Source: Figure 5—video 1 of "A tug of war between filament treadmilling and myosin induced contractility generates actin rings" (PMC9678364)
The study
The authors combine computer simulations of actin networks with live imaging of Jurkat T cells to ask how actin filament turnover and non-muscle myosin II activity influence the organisation of the actin network.

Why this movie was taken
It is the live-cell test of changing myosin activity. Jurkat T cells expressing F-tractin-EGFP (reports F-actin; shown in greyscale) spread on glass coated with anti-CD3 antibody, which activates them. Drug or vehicle was added after the cells had formed an actin ring. Three panels, by their labels: left, 0.5% DMSO (vehicle); middle, 50 nM Calyculin A (CalyA), used to enhance myosin II activity; right, 100 µM Y-27632, a Rho kinase inhibitor used to lower it. TIRF imaging near the glass, 100X objective. The printed clock (min:s) runs from about -02:51 to 10:00, with 0 the first frame after addition. The methods give 2 s between frames, but the clock averages about 3.5 s per movie frame, so the playback interval is uncertain. Scale bar 10 µm.

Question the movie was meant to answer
Does changing myosin II activity alter the distribution of F-actin in a spread T cell, and if so how and when?

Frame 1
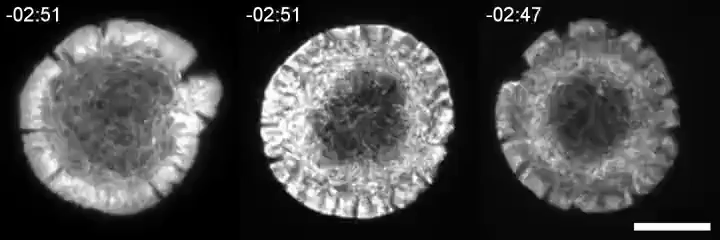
These three Jurkat T cells have been activated through their T cell receptors by anti-CD3 on the glass, and each has flattened into a disc about 25 µm wide with its F-actin organised as a peripheral ring around an actin-poor centre. In such contacts, known from other work, receptor signalling drives Arp2/3-dependent branched assembly at the edge. The network flows inward, and formin-made filaments are gathered by myosin II into concentric arcs [PMC5560663] before actin thins out at the centre [PMC4956410]. A ring can therefore persist while turnover replaces what flow and contraction carry inward.

The experiment shifts the contraction side of that balance. Calyculin A blocks the phosphatase that dephosphorylates myosin light chain, along with other type 1 and 2A phosphatases [PMC1847834]. Y-27632 inhibits Rho kinase, which promotes that phosphorylation; neither acts on myosin alone.

Nothing has been added yet, so the differences between the cells are baseline variation. The vehicle cell concentrates F-tractin in a band about 4–5 µm wide, split by radial clefts. The CalyA cell has a broader, patchy ring with radial ridges, and the Y-27632 cell a notched lamellipodium outside a textured inner zone. Sparse filaments still cross the CalyA cell's centre, so it is depleted of F-actin near the glass rather than empty. Each cell is best compared with itself.

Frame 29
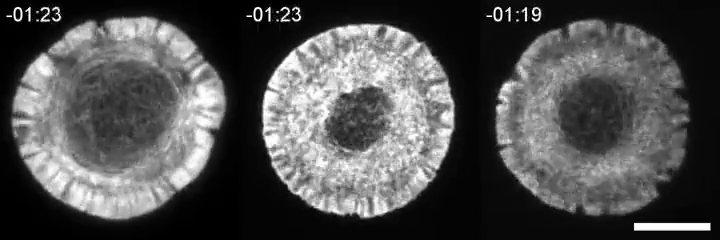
All three cells are still remodelling their actin before any drug arrives: filaments turn over continually, and the rings' shapes are changing too. The clearest case is the future CalyA cell, whose actin-poor centre shrinks from about 12 to 8–9 µm across, mostly in the first minute, while its outer edge stays put. F-actin has therefore advanced inward without the cell contracting, probably because inward flow or local assembly outpaces disassembly at the ring's inner border.

The other two cells are still spreading. The vehicle cell's footprint grows by about 13% as its edge advances and its deep cleft closes. Concentric arcs become distinct along its inner border and its centre rounds up and dims, consistent with circumferential bundles gathered by myosin II, though myosin is not imaged. The Y-27632 cell's footprint grows by about 11% as lamellipodial notches fill, and its centre barely changes. Any later closure in the CalyA cell, or spreading in the others, must be judged against these pre-existing trends.

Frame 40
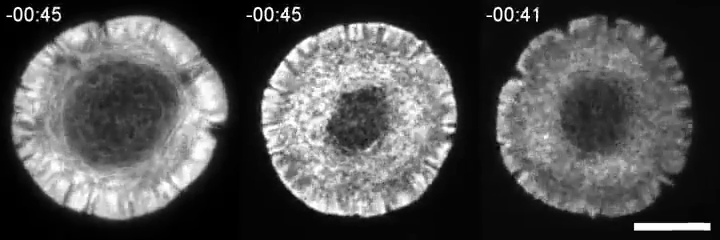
The CalyA cell's inner actin border has nearly stalled before any drug arrives. Its depleted centre stays about 8–8.5 µm across and becomes only more angular, so supply of F-actin by flow and assembly now roughly matches its removal at that border. The earlier trend was therefore decelerating, which makes a renewed closure after addition easier to attribute to treatment. The ring is still dynamic: its F-actin patches rearrange continually, while a short, bright bundle persists along one side of the centre, perhaps held under tension by myosin II.

The vehicle cell keeps its concentric arcs and its centre narrows little if at all, while a cleft deepens at its edge. In the Y-27632 cell the notches my last note described as filling have deepened again in places, even as neighbouring lobes advance. Local cycles of protrusion and retraction thus run on top of continued net spreading, since the footprint of both this cell and the vehicle cell still grows by about 3%. The Y-27632 cell's centre tightens only slightly, by well under 1 µm, so modest drift must be allowed for there too.

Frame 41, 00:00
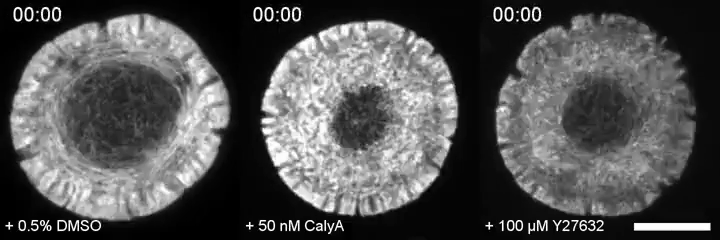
The three cells have just received drug or vehicle, and none yet shows a response that can be assigned to treatment. Addition fell somewhere in an unfilmed gap of about 45 s, so exposure may already have lasted up to that long, and response times counted from this frame are minimum values. The CalyA cell keeps its outer edge and a depleted centre a little over 8 µm across, supporting the stall noted earlier. Its network still turns over beneath that stable outline: the bundle beside the centre is no longer distinct, so it was transient rather than a lasting contractile cable, and radial clefts now divide the peripheral F-actin more clearly.

The vehicle cell retains its concentric arcs and wide centre, and its edge clefts rearrange, some deepening while the one on its flank becomes shallower. The Y-27632 cell's centre is also essentially unchanged, and its edge advances in places by up to about 0.5 µm, continuing its earlier spreading. Filaments look crisper in the vehicle cell and somewhat so in the Y-27632 cell, but not in the CalyA cell, so this is probably a change of focus at addition rather than new bundling.

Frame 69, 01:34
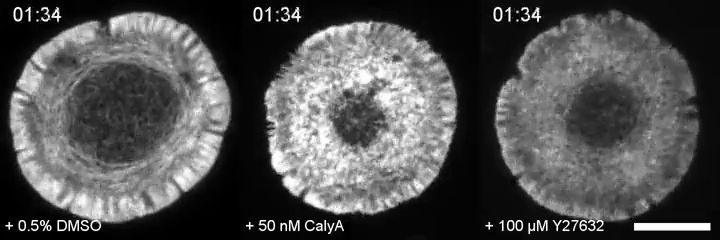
The CalyA cell now shows the first changes that look like a treatment response: its F-actin shifts inward, and then its edge starts to give way. By about 00:46, F-tractin rises by some 15% in the band bordering the centre, and the centre, which had stalled, closes by about 1 µm to 7.5 µm. From about 00:50–01:00 one flank flattens and pulls back, reaching roughly 1 µm by 01:34, while the bright patches at the edge fade. The retreating margin becomes serrated with fine spikes from about 01:15, probably retraction fibres. This order fits stronger myosin II contraction drawing the network inward faster than edge assembly replaces it, although calyculin A could also affect assembly or adhesion. The dimmer belt behind the edge was there before addition, so it is not part of the response.

The vehicle cell's arcs persist and its edge advances slightly, while its centre does not narrow. Renewed closure is therefore not a shared drift here, though the CalyA cell had closed spontaneously earlier. In the Y-27632 cell the edge advances slightly and the filament texture softens, but only back to its pre-addition level, so focus could explain it. Its centre remains open and nearly unchanged.

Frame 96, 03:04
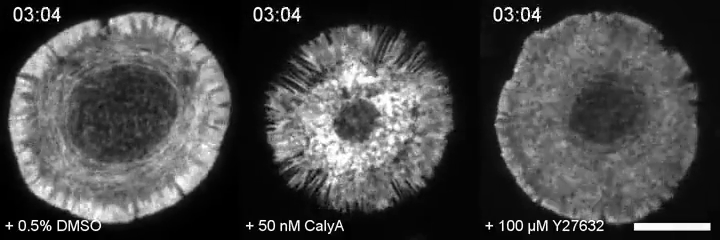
The CalyA cell is now contracting around almost its whole perimeter. Its F-actin sheet withdraws from one flank by 01:48, from a second sector by about 02:04–02:20, and from much of the remaining edge by 03:04. Radial strands span the gaps with their tips near the old margin, which supports retraction fibres held by persistent adhesions. The cell body therefore shrinks more than its footprint. F-tractin concentrates in a narrower band around the centre, which rounds up and closes from about 7.5 to 6 µm. These changes suggest myosin II-driven inward transport outrunning assembly at the edge. Transport is not the whole account, however: F-tractin summed over the cell falls by about a quarter while the inner zone gains only a little, so peripheral F-actin is also being lost or lifted from the TIRF field.

The vehicle cell keeps its broad ring, arcs, edge and centre width. The Y-27632 cell stays spread and fills its deepest notch. Its F-actin evens out because the inner band around the centre fades by about 15% while the edge keeps its signal, as expected if weaker contraction gathers fewer filaments; its centre stays open at about 9–10 µm.

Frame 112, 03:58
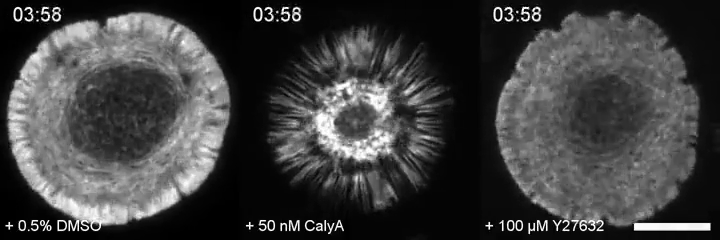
The CalyA cell's inner actin network now pulls together into a compact ring and separates from the periphery. Gaps open beside it by about 03:20 and nearly encircle it by 03:48, as the dense F-actin zone shrinks from about 16 to 11–12 µm across. The fibre tips barely move, while the peripheral sheet between them breaks up into longer radial strands. This fits a contractile network tearing away from actin still anchored to the glass. The centre keeps closing at about 1 µm per minute, from 6 to 5 µm, flattening along one axis, so the outer border now travels much faster than the inner one. F-tractin summed over the cell drops from about 70% to 45% of its level at addition, with little gain inside the ring. The periphery is therefore emptied mostly by disassembly or by membrane lifting out of the TIRF field, rather than by delivery to the core.

The vehicle cell keeps its arcs, edge, open centre and total signal. The Y-27632 cell remains spread, but its dim centre widens by about 2 µm as the surrounding band fades; the centre itself gains no F-actin. Faint circumferential filaments lie along this softening border. In other Jurkat contacts, blebbistatin let arcs accumulate in the depleted zone [PMC4956410], so they may be arcs no longer held under tension. Part of its edge becomes newly scalloped from about 03:40, so the smoothing noted earlier was temporary.

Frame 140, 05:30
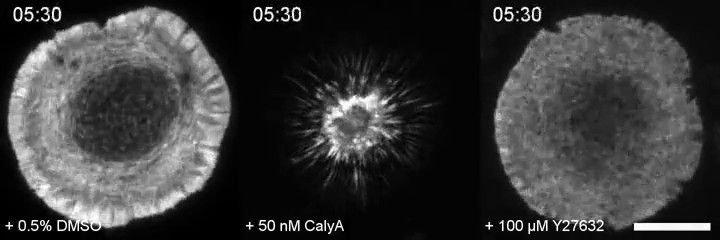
The CalyA cell continues to contract, and its peripheral actin is dwindling. The dense F-actin ring shrinks from about 10–11 to 7–8 µm across, mostly by 05:00, and the depleted centre tightens by about 1 µm, turns irregular and begins to fill with faint F-tractin. The sheet remnants between radial strands are largely gone by 04:44, and the strands then thin and dim, outermost first. F-tractin summed over the cell falls to about 18% of its level at addition, and the ring itself stops gaining, so this is net loss from the TIRF field. Disassembly without replacement at the edge probably contributes, though membrane lifting would look similar. Short new strands fray from the ring's outer border, partly filling the earlier gap, so the ring probably remains tethered as it withdraws rather than having torn free completely.

The vehicle cell keeps a bright lamellipodium and stacks clearer arcs around a slightly narrower centre, while one edge sector protrudes after 05:00. In the Y-27632 cell, the inner arcs and central border blur further as the dim zone widens to about 14 µm without its middle filling in, while the edge still advances. That is consistent with weak contractility failing to sweep F-actin into a ring, although faster severing by cofilin, which Rho kinase restrains through LIM kinase, could also thin the inner band.

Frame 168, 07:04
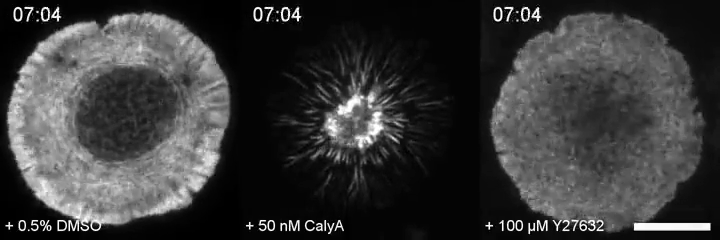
The CalyA cell's contraction is slowing, and its actin is resolving into a compact core with radial bundles. The dense F-actin ring loses only about 0.5–1 µm in diameter and condenses into bright clumps around a smaller, irregular centre. This suggests that little network remains to be drawn in, or that packing and tethering now resist myosin II. The peripheral loss has stopped: the strands become more distinct, their outer parts are visible again near the former margin, and F-tractin in that zone recovers by about 15% while the core loses a few per cent. F-actin therefore persists or reassembles along the retraction fibres, probably by bundling, although membrane settling back into the TIRF field could also brighten them.

The vehicle cell stays spread, and its centre narrows by about 0.5 µm behind a smoother, sharper border lined by arcs, consistent with continued inward flow balanced by disassembly. The Y-27632 cell spreads slightly further, by up to about 0.5 µm along parts of its edge. Its centre stays diffuse and without arcs, as expected with weak contractility.

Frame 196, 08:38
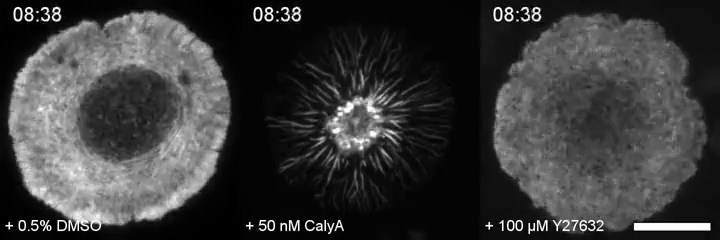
The CalyA cell's contraction has nearly run its course. Its F-actin core loses only about another 0.5 µm in diameter, while its bright mass breaks up into discrete foci around the small centre. Outside it, the radial bundles become longer, more continuous and more numerous toward the old margin, strengthening the case that F-actin persists or reassembles along retraction fibres; membrane settling into the TIRF field remains possible. Many bundles now look wavy rather than straight, perhaps because they carry less tension once the core stops pulling inward. No broad lamellipodial sheet returns, so the cell has not rebuilt its ring.

The vehicle cell stays spread as its centre narrows by about 0.5–1 µm, continuing the drug-independent drift. Its edge clefts become shallower, and its lamellipodial band stands out less from the interior.

The Y-27632 cell becomes more lobed, mainly from about 08:08, with lobes pushing out slightly between notches. Its edge therefore still protrudes locally under Rho kinase inhibition, while its interior remains diffuse, without a sharply bordered ring.

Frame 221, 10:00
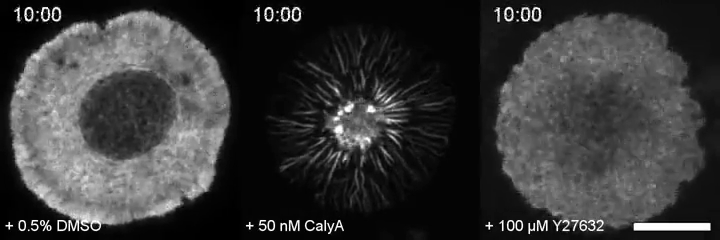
The CalyA cell has stopped contracting, but its F-actin core is still reorganising and thinning. The core stays about 7 µm across while its F-tractin falls by roughly 15%. Most surviving foci keep their places around one side; on one flank two or three coalesce into a single focus, while those beside it fade where they lie, leaving that part diffuse. Local disassembly therefore explains more of the change than gathering by residual contraction, though membrane lifting could also dim foci. The radial bundles barely move and keep their signal, so they are probably still anchored, and no peripheral sheet returns.

The vehicle cell's lamellipodium, which I described as losing contrast, is distinct again from about 09:04 along one flank, with a dimmer belt behind it. Edge assembly therefore probably fluctuates locally. Its centre narrows by no more than about 0.5 µm and some arcs fade, yet the ring survives.

The Y-27632 cell's broad lobes give way to finer scallops around a diffuse centre.

Across these three cells, calyculin A is followed within minutes by collapse of the ring and loss of most F-actin near the glass, and Rho kinase inhibition by gradual loss of the ring's inner band. One cell per condition, without myosin imaging, cannot establish the mechanism.

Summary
A T cell activated through its receptor keeps a peripheral F-actin ring by balancing edge assembly, inward flow, myosin II contraction and disassembly. Before addition the cells were still remodelling: the future CalyA cell's depleted centre shrank from about 12 to 8–8.5 µm, then nearly stalled, and the other two were spreading.

After calyculin A, F-tractin rose beside the centre and the centre closed by about 1 µm by 00:46; one flank began to withdraw from about 00:50–01:00. By 03:04 retraction was nearly all around. The inner network separated from much of the periphery by 03:48 and compacted to 7–8 µm by 05:30, when only about 18% of the cell's F-tractin signal remained near the glass. Foci and radial bundles persisted to 10:00, without a renewed lamellipodial sheet.

The Y-27632 cell stayed spread and its edge kept protruding locally. Its inner band faded by 03:04, and its dim centre widened from about 9–10 to 14 µm by 05:30, with a diffuse border.

The vehicle cell kept its ring and about 90% of its signal, although its centre narrowed by roughly 2 µm, mostly after 05:30, and its arcs partly faded.

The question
Yes, in these cells: treatments expected to change myosin II activity in opposite directions were followed by opposite changes in F-actin distribution. With calyculin A, F-actin shifted inward within about a minute and the ring collapsed into a clumped core by about 05:30. The core gained far less than the periphery lost, so this is contraction plus large net loss near the glass, not transport alone. With Y-27632, the ring lost its inner band over about 2–6 minutes, while the edge persisted and the centre did not fill. In a companion movie of another activated Jurkat cell, myosin light chain lies in the inner ring and is sparse at the edge, so the inner band is where a myosin effect would be expected. The vehicle cell kept both ring and border to 10:00, so neither outcome is explained by vehicle or imaging alone.

The answer is partial. There is one cell per condition, myosin is not imaged here, both drugs affect other targets, and TIRF cannot separate F-actin loss from membrane lifting. Addition fell in an unfilmed gap of about 45 s, so all latencies are minimum values.

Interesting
1. Radial F-actin bundles outlast the CalyA cell's sheet, dimming by 05:30, then regaining about a third of their signal and becoming wavy by 08:38 as the core dims. F-actin may reassemble or bundle along anchored retraction fibres as tension falls. Their persistence is fairly certain, its cause is not. Image membrane, an adhesion marker and F-tractin together, photobleach the bundles, and sever them by laser to measure recoil.

2. The CalyA core breaks into foci that become fewer by 10:00, rather than closing to a point. A few coalesce, but others fade in place, so patches surviving local disassembly look likelier than merging actomyosin clusters. I have low confidence in either. Image myosin light chain alongside F-actin, and repeat with turnover slowed by jasplakinolide.

3. The Y-27632 cell loses its inner band while its edge still protrudes, so contractility may set the inner border more than it sets edge assembly. I am moderately confident, though Rho kinase also limits cofilin through LIM kinase. Compare blebbistatin (a non-phototoxic form) and myosin IIA depletion, with Arp2/3 inhibition to test the edge.

